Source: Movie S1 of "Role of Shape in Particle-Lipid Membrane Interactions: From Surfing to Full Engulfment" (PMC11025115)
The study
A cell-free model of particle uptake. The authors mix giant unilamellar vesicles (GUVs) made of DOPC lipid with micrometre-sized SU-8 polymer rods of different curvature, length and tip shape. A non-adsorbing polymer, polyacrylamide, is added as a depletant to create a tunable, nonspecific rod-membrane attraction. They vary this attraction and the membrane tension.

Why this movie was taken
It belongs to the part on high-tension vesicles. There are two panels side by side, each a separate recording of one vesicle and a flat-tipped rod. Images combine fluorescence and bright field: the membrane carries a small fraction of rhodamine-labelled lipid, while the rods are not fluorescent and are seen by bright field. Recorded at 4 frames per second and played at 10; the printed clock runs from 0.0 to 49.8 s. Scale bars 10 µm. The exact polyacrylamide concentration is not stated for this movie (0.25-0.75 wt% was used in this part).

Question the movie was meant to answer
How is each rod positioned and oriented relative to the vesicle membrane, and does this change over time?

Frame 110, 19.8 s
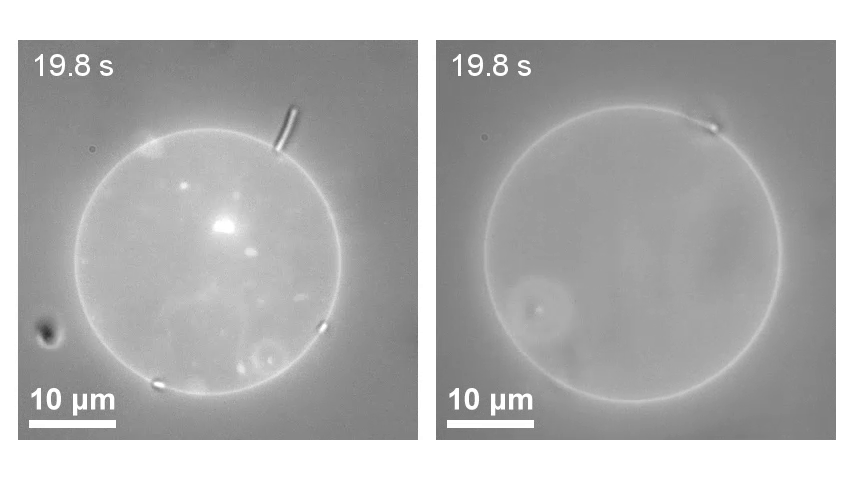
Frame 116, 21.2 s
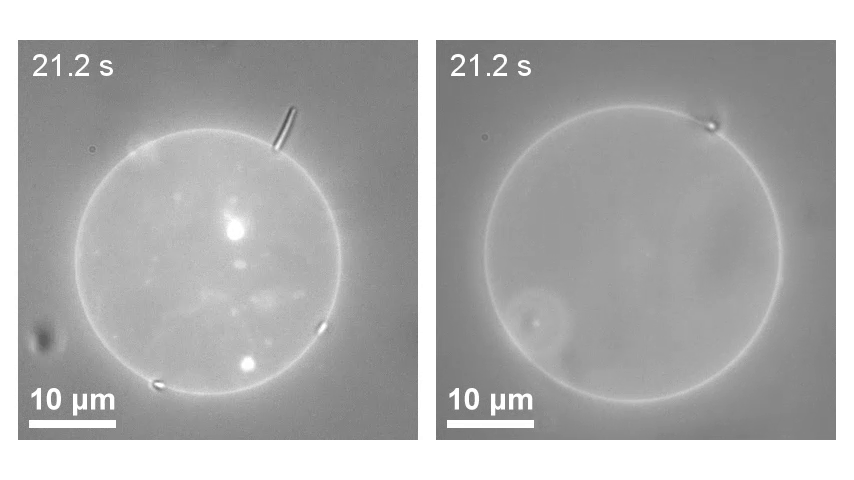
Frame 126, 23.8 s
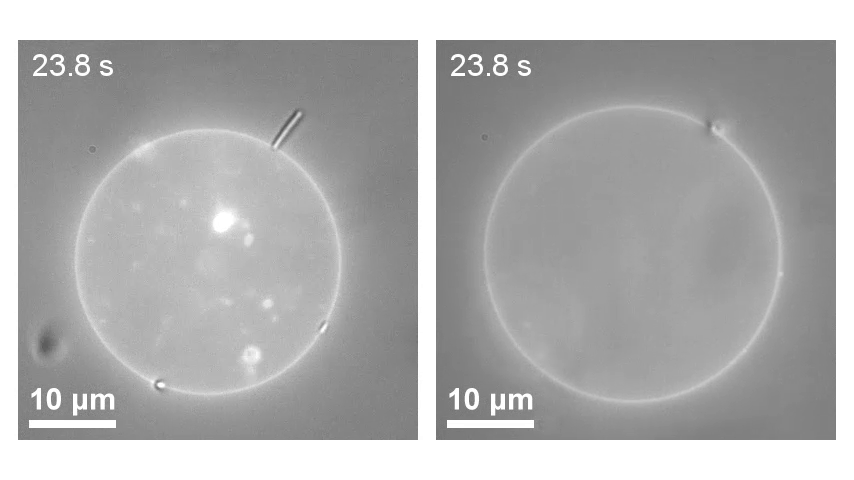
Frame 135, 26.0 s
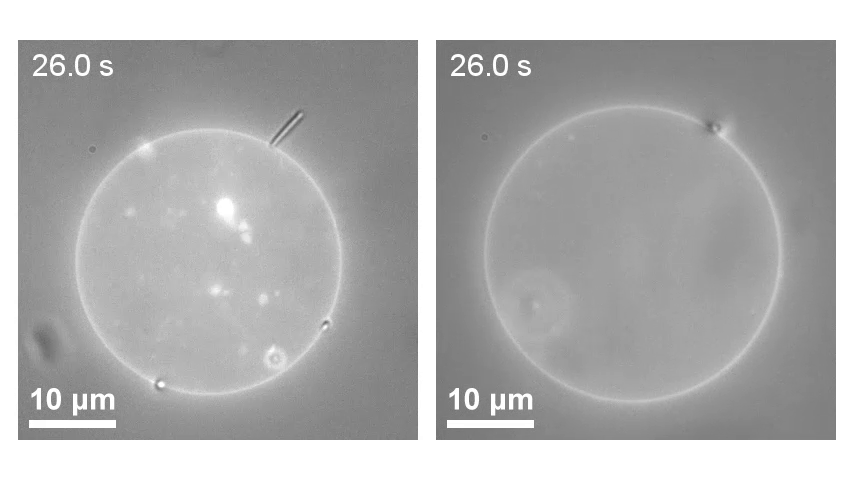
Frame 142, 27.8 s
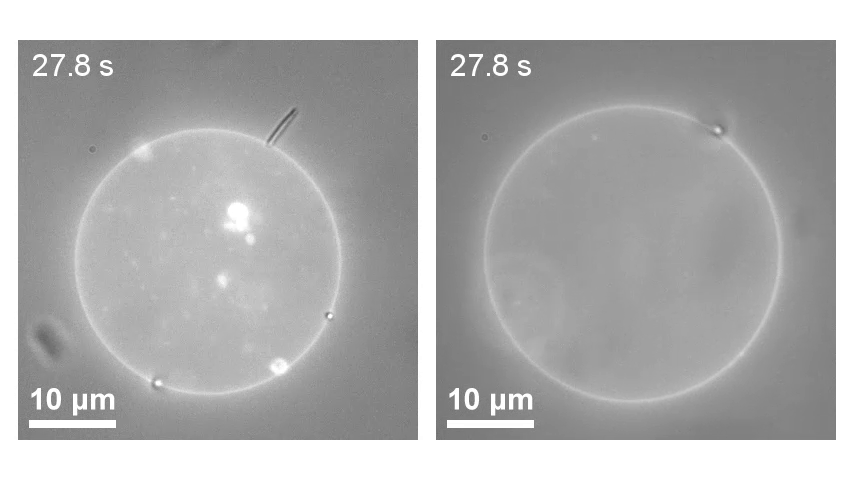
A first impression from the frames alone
The foreshortened phase of the side-on rod may be a reversible excursion toward end attachment, not only yaw in depth. Frames: the rod changes from a wedge to a compact spot within about half a second near 17.5-18 s. It stays compact for about 13 s, with a blurred patch or shadow just outside the contour (clear near 21-26 s), then lengthens back to about 5 µm over roughly 1.5 s. Pure yaw with the flank attached should put nothing outside the membrane beyond the rod's own thickness. A rod lifted at one end, or held by its tip slightly above or below the equator and tilted along the line of sight, could give both the spot and the outside shadow. If one end did lift and re-adhere, the side-on pose would be less deeply trapped than the movie suggests. Inference: yaw is still the simpler reading, but the frames do not exclude partial lifting.

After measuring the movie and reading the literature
Side-lying rod turns in depth, not lifted
A plastic rod lying on a vesicle shrinks to a bright spot for several seconds, most likely because it turns to point along the viewing direction; its dark image stays on the membrane line, so the patch outside the membrane is best read as out-of-focus light and not as a lifted end.

What could not be tested comes first. There is no z-stack and the rod is not fluorescent, so flank contact is inferred, and this is one event on one rod. The question is whether a rod lying on its side on a tense vesicle let go at one end, or only swung round so that we saw it end-on.

The shortening is real. The bright part falls from about 4 µm or more to under 1 µm between 13 and 19 s while the vesicle outline keeps its size, so a large focus change did not cause it. The first description needs correcting: for most of the supposed 13 s a blurred far end stays visible to one side, and only about 5 s (frames 121-141) are near end-on. The sharp return to a bar coincides with an abrupt, focus-like change at frames 169-171.

The patch outside the contour is also real, but it is not a sign of lifting. It is there in frames 50-98, when the rod is plainly a bar or wedge, and a bright-field model of a rod turned in depth with no lift gives fringes 1.8-4.3 µm outside the membrane.

Position is the better test. Near the equator, 'away from the membrane' lies in the image plane, so a lifted end must move outward in the picture. In 58 of 58 frames the dark image is centred within 0.17 µm outward of the membrane, and it reaches no further out than when the rod is plainly side-on. The same estimator puts the tip-attached rod in the left panel at 2.29-2.49 µm even when strongly blurred. The model expects 1.0-1.4 µm for a 10° lift (slightly different estimator). By eye, a side-attached rod in Movie S2 passes through the same wedge, spot and dark-bright pair; its numbers are not reliable.

Against this reading: in frames 121-141 the far end is not resolved, the outside lobe is one-sided, and the dark-bright axis leans about 20-35° outward. Attachment slightly off the equator would do that (inference), but a lift of 10° or less is not excluded.

The paper shows this rod as an in-focus still (Fig 1a), says side-attached rods hold firmly, reports no spontaneous side-to-tip change and puts tip overlap at about 9% of side overlap. I found no comment on its turning in the parts read. Reversible z tilting of adhered rod-shaped bacteria is reported on flat membranes (PMC6354740). The finding is best read as projection and defocus of ordinary turning on the membrane. Interest is low.

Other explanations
(1) Reversible one-end lift above about 10° (2-3%). For: one-sided outside lobe in frames 121-141. Against: dark centroid at most 0.17 µm in 58 of 58 frames, no outward dark body as in the lifted models or the left panel.

(2) Lift of 10° or less, only in frames 121-141 (about 5%). For: axis leaning 20-35° outward while the far end is unresolved. Against: centroid +0.03±0.11 µm; attachment a few µm off the equator would also give several degrees of lean with the flank attached (inference). Not excluded.

(3) Tip attachment tilted along the line of sight (under 1%). A rod perpendicular to the membrane here would project about 5 µm radially, as the left one does; a rod along the line of sight at the equator lies in the membrane plane.

(4) Refocus makes the spot (about 2%). Radius is constant through the window. A focus-like change at 169-171 does explain the sudden sharp return.

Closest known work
Nearest opened paper apart from the source: PMC6354740 (keyword passages). Rod-shaped E. coli on a planar POPC membrane show reversible rocking with occasional tilting in z; inorganic microrods are mostly confined. Same: reversible orientation changes of an adhered rod. Differs: flat membrane, bacterial flagella as proposed source, actual z tilt reported.

PMC11025115 (source; opened): same rod; side-wrapped state said to be stable; turning of this rod not discussed.

PMC10214445 (keyword passages): dumbbells diffuse on a GUV and tilt during wrapping; ligand binding, wrapping-driven.

PMC5638882 and PMC10372639: search hits only, not opened.

Left as new: nothing of weight; only that this side-attached rod turns in depth, which is expected of a rod on a fluid membrane (inference).

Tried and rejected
- Outward halo extent as a test of lift: rejected; a similar halo is present while the rod is a bar or wedge and with zero lift in the model.
- First far-end estimator (-0.01±0.06, +0.07±0.05, +0.02±0.03 µm) looked only to one side of the spot, so it could have missed a body straight outward; replaced by the unrestricted one in a check, with the same conclusion.
- First simulation run gave no output; rerun on a smaller grid.
- Movie S2 numbers: circle fits failed in checks. With a better starting circle 15 of 47 frames were rejected, and some accepted fits still sit off the membrane, so only 3 spot frames remain (dark centroid 0.37±0.21 µm) and the tip-attached group scatters (0.90±1.60 µm). S2 is therefore used by eye only.
- Jumps 60 frames apart as refocus events: look like codec key frames.

